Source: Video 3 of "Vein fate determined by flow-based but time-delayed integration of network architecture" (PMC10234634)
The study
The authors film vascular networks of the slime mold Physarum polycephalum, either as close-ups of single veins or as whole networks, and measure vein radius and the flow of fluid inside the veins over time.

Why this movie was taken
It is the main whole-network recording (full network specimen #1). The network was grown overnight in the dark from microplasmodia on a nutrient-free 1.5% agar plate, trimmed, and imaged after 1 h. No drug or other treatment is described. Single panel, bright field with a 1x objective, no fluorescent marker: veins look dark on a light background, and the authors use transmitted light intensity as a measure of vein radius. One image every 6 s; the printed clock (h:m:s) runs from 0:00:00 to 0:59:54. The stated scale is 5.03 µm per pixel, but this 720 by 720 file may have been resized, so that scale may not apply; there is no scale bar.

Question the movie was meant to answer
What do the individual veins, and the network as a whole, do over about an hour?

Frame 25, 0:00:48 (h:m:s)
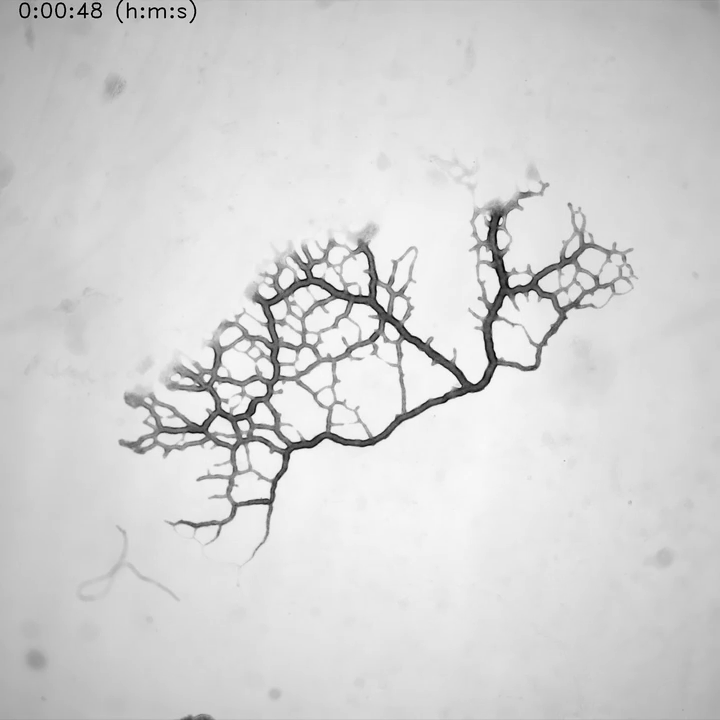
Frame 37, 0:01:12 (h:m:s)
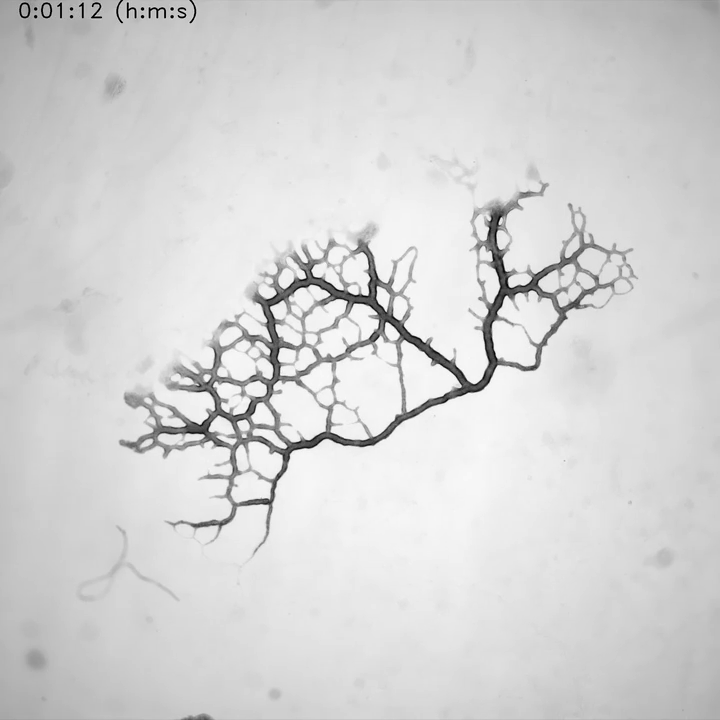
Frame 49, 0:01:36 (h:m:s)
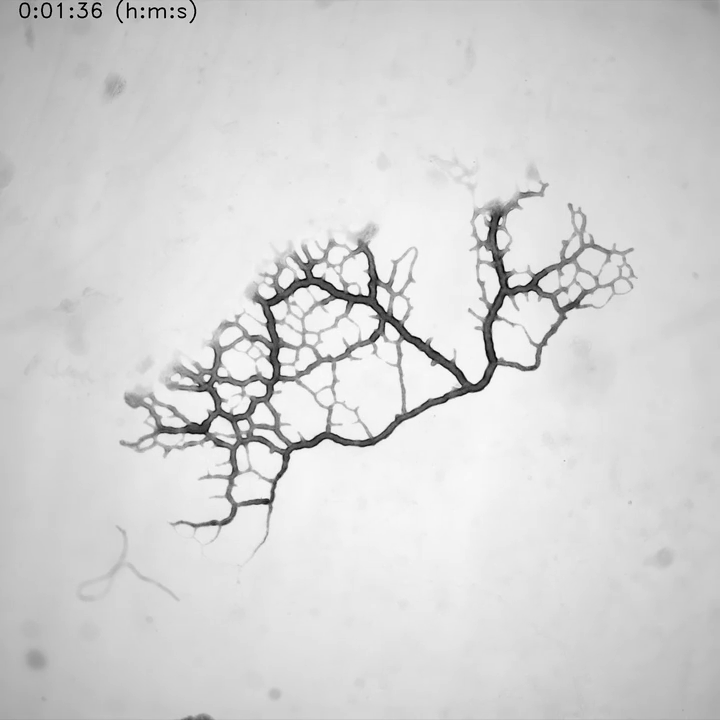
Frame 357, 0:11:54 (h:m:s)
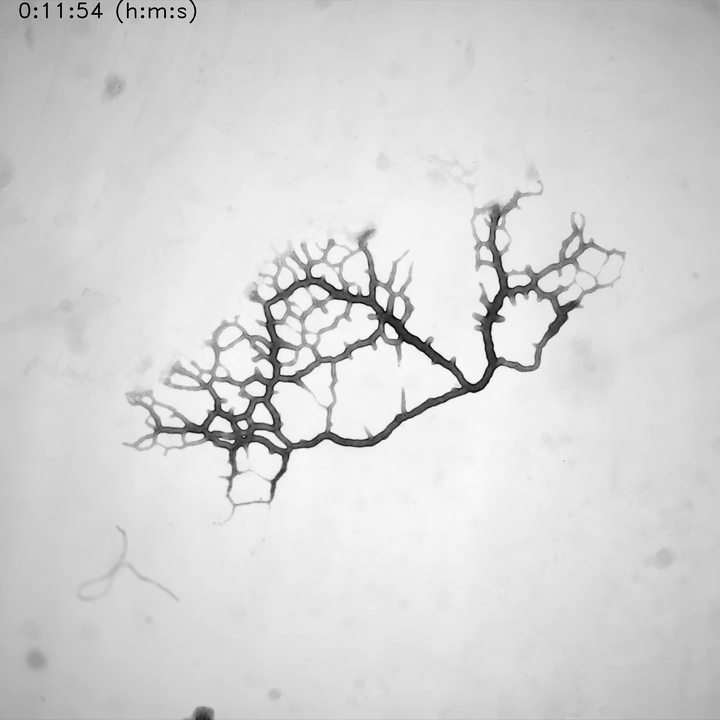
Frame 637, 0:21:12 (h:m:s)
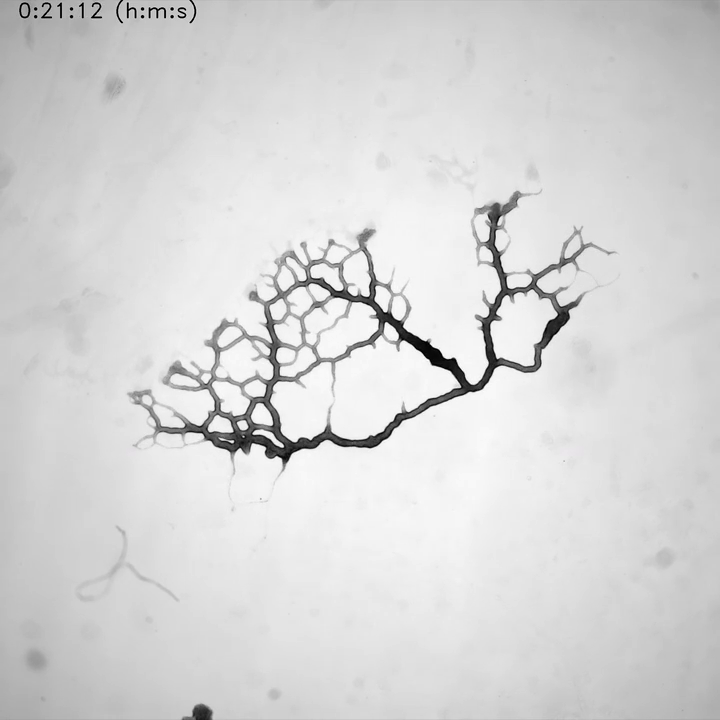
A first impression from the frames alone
Recovered endoplasm may be parked at the root of the region being dismantled. The tail junction becomes thick and lumpy while the tail empties, and the smaller lobe's outer vein swells while the mesh attached to it disappears. Both reservoirs therefore sit at the stump of a lost region, not at the fronts that later fill (seen). The upper arm swells later, without an equally large collapsing region beside it, so it may be a second-stage store. A local parking rule, with compliant stumps taking the volume first and releasing it later, is inference. It would make the first swelling a consequence of where pruning happens and not only of shear at the wall.

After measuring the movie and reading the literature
Swellings are mostly not fed by dying neighbours
In a slime-mould network that is dismantling its edges, veins beside two collapsing parts swell for a while, but the dying part next door can account for at most about a quarter of one swelling and under half of the other, and the same pattern is not found in two other specimens.

Physarum is one giant cell whose veins share a pool of fluid, so a part that is dismantled must send its contents elsewhere. The first reader saw two lumpy swellings beside two collapsing parts and proposed that fluid is parked at the stump.

First, what cannot be shown: flow direction was not measured and no mesh was cut, so sources are inferred from net volume changes.

The swellings are real: three of three in this movie. Background light is steady and total absorbance holds within 2-3%, so they are moving material rather than lighting.

A general parking rule fails. While the tail lost almost half its content, its junction shrank too. Later the junction and bottom vein gained 1,690 while the tail lost 461, at most 27% of that; the north-west arc lost 1,393. The bottom vein thickened along much of its length, not just at the stump. The largest swelling, in the upper arm, has little pruning beside it. Roots of 39 pruned clusters gained no more than matched distant veins in 54% of cases, and gain was unrelated to lost volume. The two largest clusters are exceptions, which explains the impression. In two other specimens only 26% of 120 and 39% of 75 roots exceeded matched veins.

The small lobe is a partial exception. It joins the rest through one trunk, and its total changed by only -87 while its bulge gained 776. No net import is needed. Its mesh could have supplied 43%, or 69% with the mesh base; the trunk and northern arm, which survive, also lost volume. But the bulge began filling while its mesh was still gaining. So here fluid stayed local, without coming only from the dying part.

Several measurements limit my reading. Arc loss correlates with bulge gain (r 0.93) although the lobe imported nothing net, so correlations between these smooth trends are weak. Tail loss keeps a positive coefficient for the bottom vein. A hand-over from the bottom vein to the upper arm matches in amount but not in rate (r -0.24). I therefore claim only redistribution within connected parts, about 50% likely.

The paper contains much of this. It plots radius near the junction and on the bottom vein, peaking near 16 min as I find, and marks the small-lobe outer vein as stabilised. It says mass must be redistributed. Its delayed-shear fit works for vein e but stays below the transient peaks of veins m and o. I found no regional balance there. Pressure, wall softness and shear as causes remain untested.

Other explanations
1. Parking at the stump as a general rule: about 10%; as part of the small-lobe bulge: plausible, about 40% (overlaps the best reading). For: the lobe balances internally; mesh and base could supply up to 69%; the balance around the bulge closes near 80-100 px (+138, -86); mesh-base loss correlates with bulge gain, r = 0.84 at a 60-frame lead (inverse sign of lag: the peak is at -60, so the gain leads the loss); tail loss leads junction gain, r = 0.67 at 120 frames; roots of the two largest pruned clusters gain more than matched veins (0.85 v 0.31; 0.49 v 0.31). Against: over all 39 clusters root gain is unrelated to lost volume (rho 0.01), 46% exceed matched veins; 0 of 2 other specimens; tail-junction balance does not close by 100 px (+533); mesh loss v bulge gain is 0.03 at zero lag and negative at positive lags; the upper arm.
2. Delayed shear feedback (the paper): about 20%. For: it fits vein e of this specimen well (Fig. 2), and in vein o shear peaks about 11 min before radius at about 16 min. Against: fits for m and o stay below the transient peak (o about 80 v 94 um); m swells while shear mostly falls. Shear is calculated, not measured.
3. Locally softer wall: about 15%. For: relative contraction amplitude in the bulge falls from 0.215 (frame 121) to 0.09 (451), though that fall begins before and the early box has moving edges; no such clear fall at other sites. Not a stiffness test.
4. Focus or lighting artefact: below 5%.

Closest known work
PMC10234634 (source; opened): nearest. Same specimen, junction and bottom veins plotted, conserved volume, avalanches, outer vein stabilised. Left as new: regional volume balances of the swellings and the negative test of stump parking.
PMC10212557 (Insight on the source; passages opened): summarises the model; no storage in the passages shown.
PMC7810851 (passages opened): biomass conserved while veins narrow during expansion; no stump swelling in the passages shown.
PMC11528663 (passages opened): total network volume under starvation; not regional transfer.
PMC6478327 (abstract only): endoplasm flow model in migrating mesoplasmodia; different body form.
Six searches, word-matched on titles and abstracts, so absence is weak evidence.

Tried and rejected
My own first reading, that the bulge is fed by network-wide transfer from the arc, was rejected by the lobe balance. So was a clean hand-over from bottom vein to upper arm (r = -0.24). A shift test gives 0 of 220 shifts reaching r = 0.90 for arc against bottom vein, but the shifts are of one smooth trend and not independent; after frame 820 r falls to 0.57. Northern-arm loss also correlates with bulge gain (r = 0.97 at 180 frames) though it lost only 124: lag correlations are poor guides to source. Tile correlation of gain with nearby loss was negative in all three movies (-0.23 to -0.39), but confounded by thin veins; replaced by the matched root test, which used only 108-206 distant patches. No single travelling lump in the kymograph. Area and linear-intensity balances drift and give different net values. Movie #2 lumps are near saturation. A check failed for memory and was rerun. Cutting a mesh cannot be done here.

